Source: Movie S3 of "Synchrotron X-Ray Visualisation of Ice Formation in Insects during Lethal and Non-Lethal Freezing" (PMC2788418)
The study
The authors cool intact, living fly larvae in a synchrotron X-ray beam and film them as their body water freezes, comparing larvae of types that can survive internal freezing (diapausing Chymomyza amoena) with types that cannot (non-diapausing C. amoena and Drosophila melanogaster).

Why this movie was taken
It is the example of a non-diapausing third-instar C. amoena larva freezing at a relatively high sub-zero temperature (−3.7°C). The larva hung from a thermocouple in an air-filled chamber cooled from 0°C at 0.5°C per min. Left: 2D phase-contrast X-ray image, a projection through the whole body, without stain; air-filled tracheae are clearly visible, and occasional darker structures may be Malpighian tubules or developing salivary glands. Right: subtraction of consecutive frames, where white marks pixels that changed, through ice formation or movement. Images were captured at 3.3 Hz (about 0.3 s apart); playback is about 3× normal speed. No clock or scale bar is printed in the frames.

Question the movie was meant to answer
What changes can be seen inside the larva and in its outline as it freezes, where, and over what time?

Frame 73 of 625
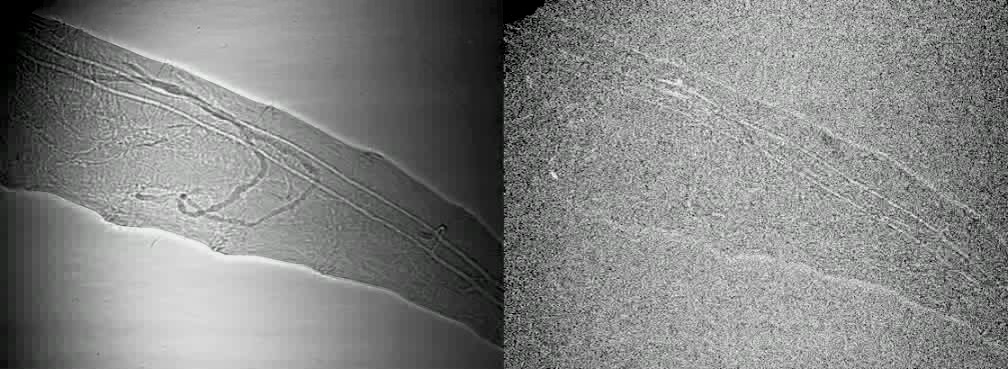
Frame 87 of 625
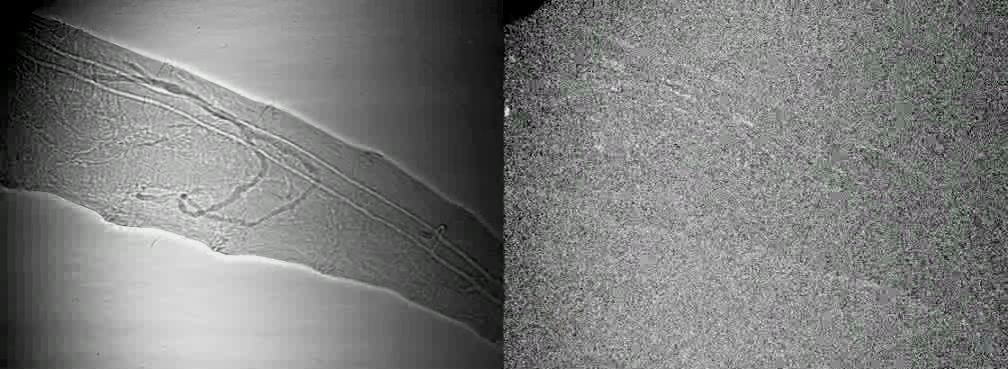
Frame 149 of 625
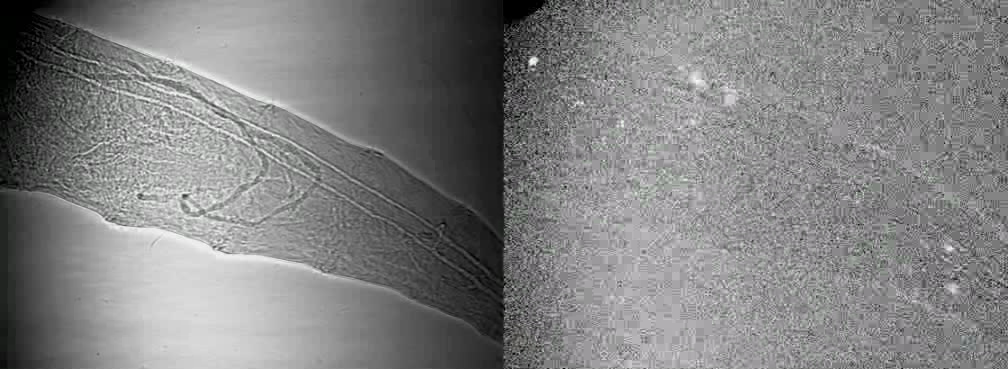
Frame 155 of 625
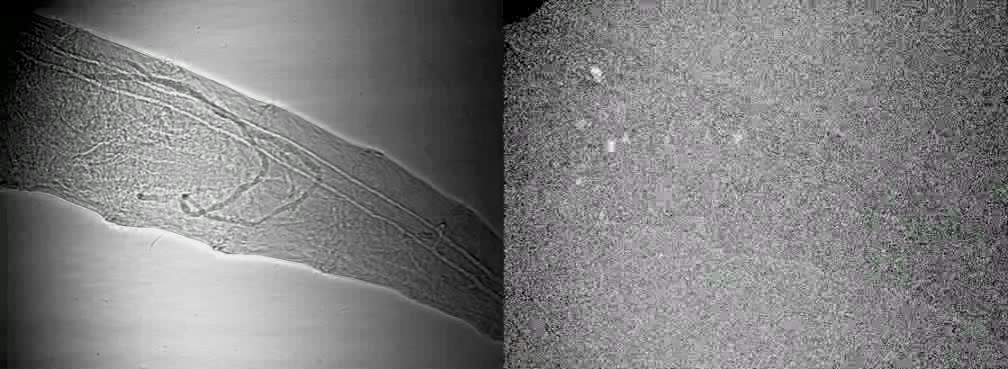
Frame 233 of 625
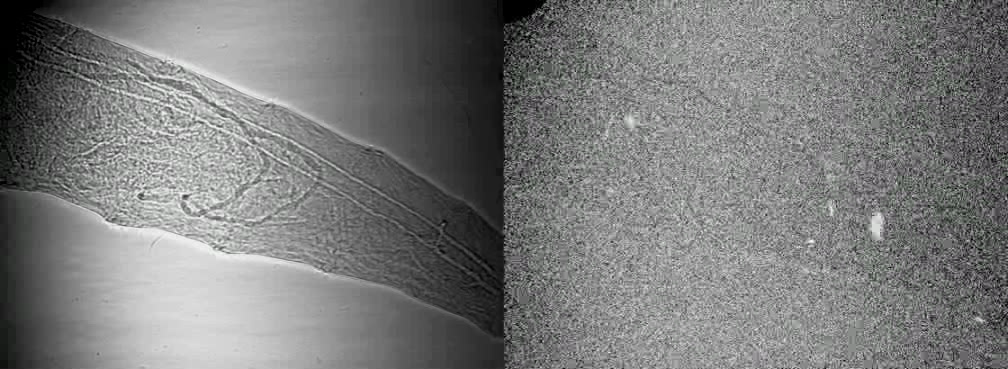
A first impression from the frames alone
Freezing flashes often come as tight pairs or clusters in the same frame, which may mean ice passes between neighbouring cells. The notes treat the flashes as independent. The sheets show many with close neighbours in the same frame: adjacent bright spots in 125, a tight group in 143, a patchy cluster at the web edge in 161, a stacked pair in 179, and a spot with a tail in 197. In other cryobiology, ice in one cell can seed adjoining cells through junctions or membrane defects. The inference is that some tissue, perhaps fat body, freezes in short local cascades of 0.3 s or less rather than cell by cell at random. One irregular compartment, a shared fluid channel or projection overlap could look the same.

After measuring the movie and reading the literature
Freezing flashes cluster no more than chance
As a fly larva freezes, small spots inside it flash, probably as pockets of water turn to ice; some flash side by side, but in this movie no more often than chance predicts, so the pairs are not evidence that ice jumps between neighbouring cells.

After the main freezing wave, this non-diapausing Chymomyza larva keeps showing small bright flashes in the subtraction panel, each where something changed between two X-ray frames. They are real detections: 361 inside the body and none outside at the same threshold. A typical flash is about 35 um across, near the 27 um the authors give for their smaller isolated freezing events. That they are ice is the authors' reading; compression of the left panel kept me from confirming a lasting change at each site.

The first reader saw flashes side by side in one frame and proposed that ice passes between neighbouring cells. The groups they named are there, although frame 161's cluster is one connected patch. Are such groups commoner than expected when many pockets are freezing in one region? Here they are not. Among 313 flashes there are 21 same-frame pairs at 8-30 px; shuffling positions among nearby times gives 21.8. Moving 10% of flashes beside partners would have been seen 99% of the time. The test is blind to touching flashes that fuse into one patch.

One result goes the other way. Movie S2, a diapausing larva, has 17 such pairs against 6.4 expected. Joining nearby fragments removes the excess (4 against 5.8), but joining was not applied to the shuffled sets, so that comparison leans towards finding nothing. S2 stays unresolved. S1 and S4 show no significant excess.

One thing is not random: a spot that flashes tends to flash again, or just beside itself, about 0.6 s later. The excess ends by about 14 px, roughly 55 um, and repetition occurs in all four movies. The simplest reading is one compartment taking more than one frame to freeze, with some carry-over from display or compression, since many S2 and S4 flashes last exactly two frames. In the Drosophila movie S4 one patch grows and then appears as two spots moving apart, which is how one freezing patch can look like a pair. Another sequence travels along a line. Whether ice runs along one tube or through a row of cells is untested. First-onset relays gave only scattered, uncorrected hits.

The paper reports isolated freezing events as fluid compartments, possibly fat-body or salivary-gland cells, and does not mention clustering. Ice passing between cells is an established idea in mammalian tissue, but this movie gives no same-frame evidence for it.

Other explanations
1. Ice passes between adjoining cells (first reader's reading). For: next-frame excess of touching positions; the S2 same-frame excess; travelling or bidirectional chains in S4, frames 89-93 and 156-162 (two sequences, seen by eye). Against: no same-frame excess in S3, S1 or S4; none at 20-30 px in the next kept frame; cells not visible; one elongated compartment freezing end to end looks the same. About 12% for a minority of flashes.
2. One compartment taking more than one frame to freeze. For: same-spot repetition in 4 of 4 movies; growing patches in S4. Likeliest source of the next-frame excess, about 65%. Against: in S2 103 of 183 and in S4 51 of 118 chains (lengths 1-5) last exactly two frames, suggesting a display or codec share.
3. Codec or display carry-over. For: subtraction noise correlates about 0.1 between consecutive S2/S4 frames and about 0 at lag 2, as expected if consecutive differences share a raw frame, or from compression. Against: shapes in S4 move and split. It could inflate repetition; it does not explain the flashes themselves. Not separated from rival 2.
4. Body motion or tracheal edges. Drift is about 1 px after frame 121, no flashes outside the body, and elongated streaks were removed in the four-movie test. Under 5%.
5. Projection overlap: always possible in a whole-body projection; can place unrelated pockets side by side.

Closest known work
Nearest, opened: PMC2788418, the source paper. Same: the isolated flashes in this movie, and the suggestion of fluid compartments or fat-body/salivary cells. Differs: no spatial statistics, no claim of spread between flashes. What is left as new is only a negative test of same-frame clustering in one larva.
PMC11252675 (opened, passages): models ice passing to neighbouring cells in liver tissue and cites the Irimia & Karlsson two- and four-cell experiments and Acker's work. Same: a frozen neighbour raises the freezing rate. Differs: mammalian cells and a model, not an intact insect.
PMC1301983 (Irimia & Karlsson 2002): tried, not in the open collection; known only through the citation.
PMC6802181 (abstract opening only): X-ray phase-contrast filming of grape buds freezing. PMC4000207 (abstract opening only): intracellular freezing in a nematode. No paper testing clustering of freezing flashes in insects appeared in 5 searches.

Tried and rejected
Peak-level detection (354 peaks; same-frame different-patch pairs 8/6/18 at 8-14/14-20/20-30 px, no shuffle run for these). Brighter threshold z>8 (no same-frame excess). Left-panel lasting change (flash sites 2.51 vs random 2.37, not clearly different; sites were higher 28 frames earlier, 2.91), which goes against clean step freezing or reflects compression. Keyframe version: weakly above controls, median 66th percentile, p=0.0004, but only 23% above the 90th, bright flashes no better, and the keyframe finder also picked non-keyframes. In S4 the left panel changed more at flash sites than aside (78% of 79); S2 60% of 112, main 55% of 121. Subtraction-gap test: noise shared only at lag 1. First-onset relay test in four movies: scattered p of 0.01-0.05 over many bins (main 8-14 px lag 1; S1 8-14 and 14-20 px lag 1; S2 14-20 px lag 2 and 20-30 px lag 0; S4 14-20 px lag 2), not consistent enough to claim.

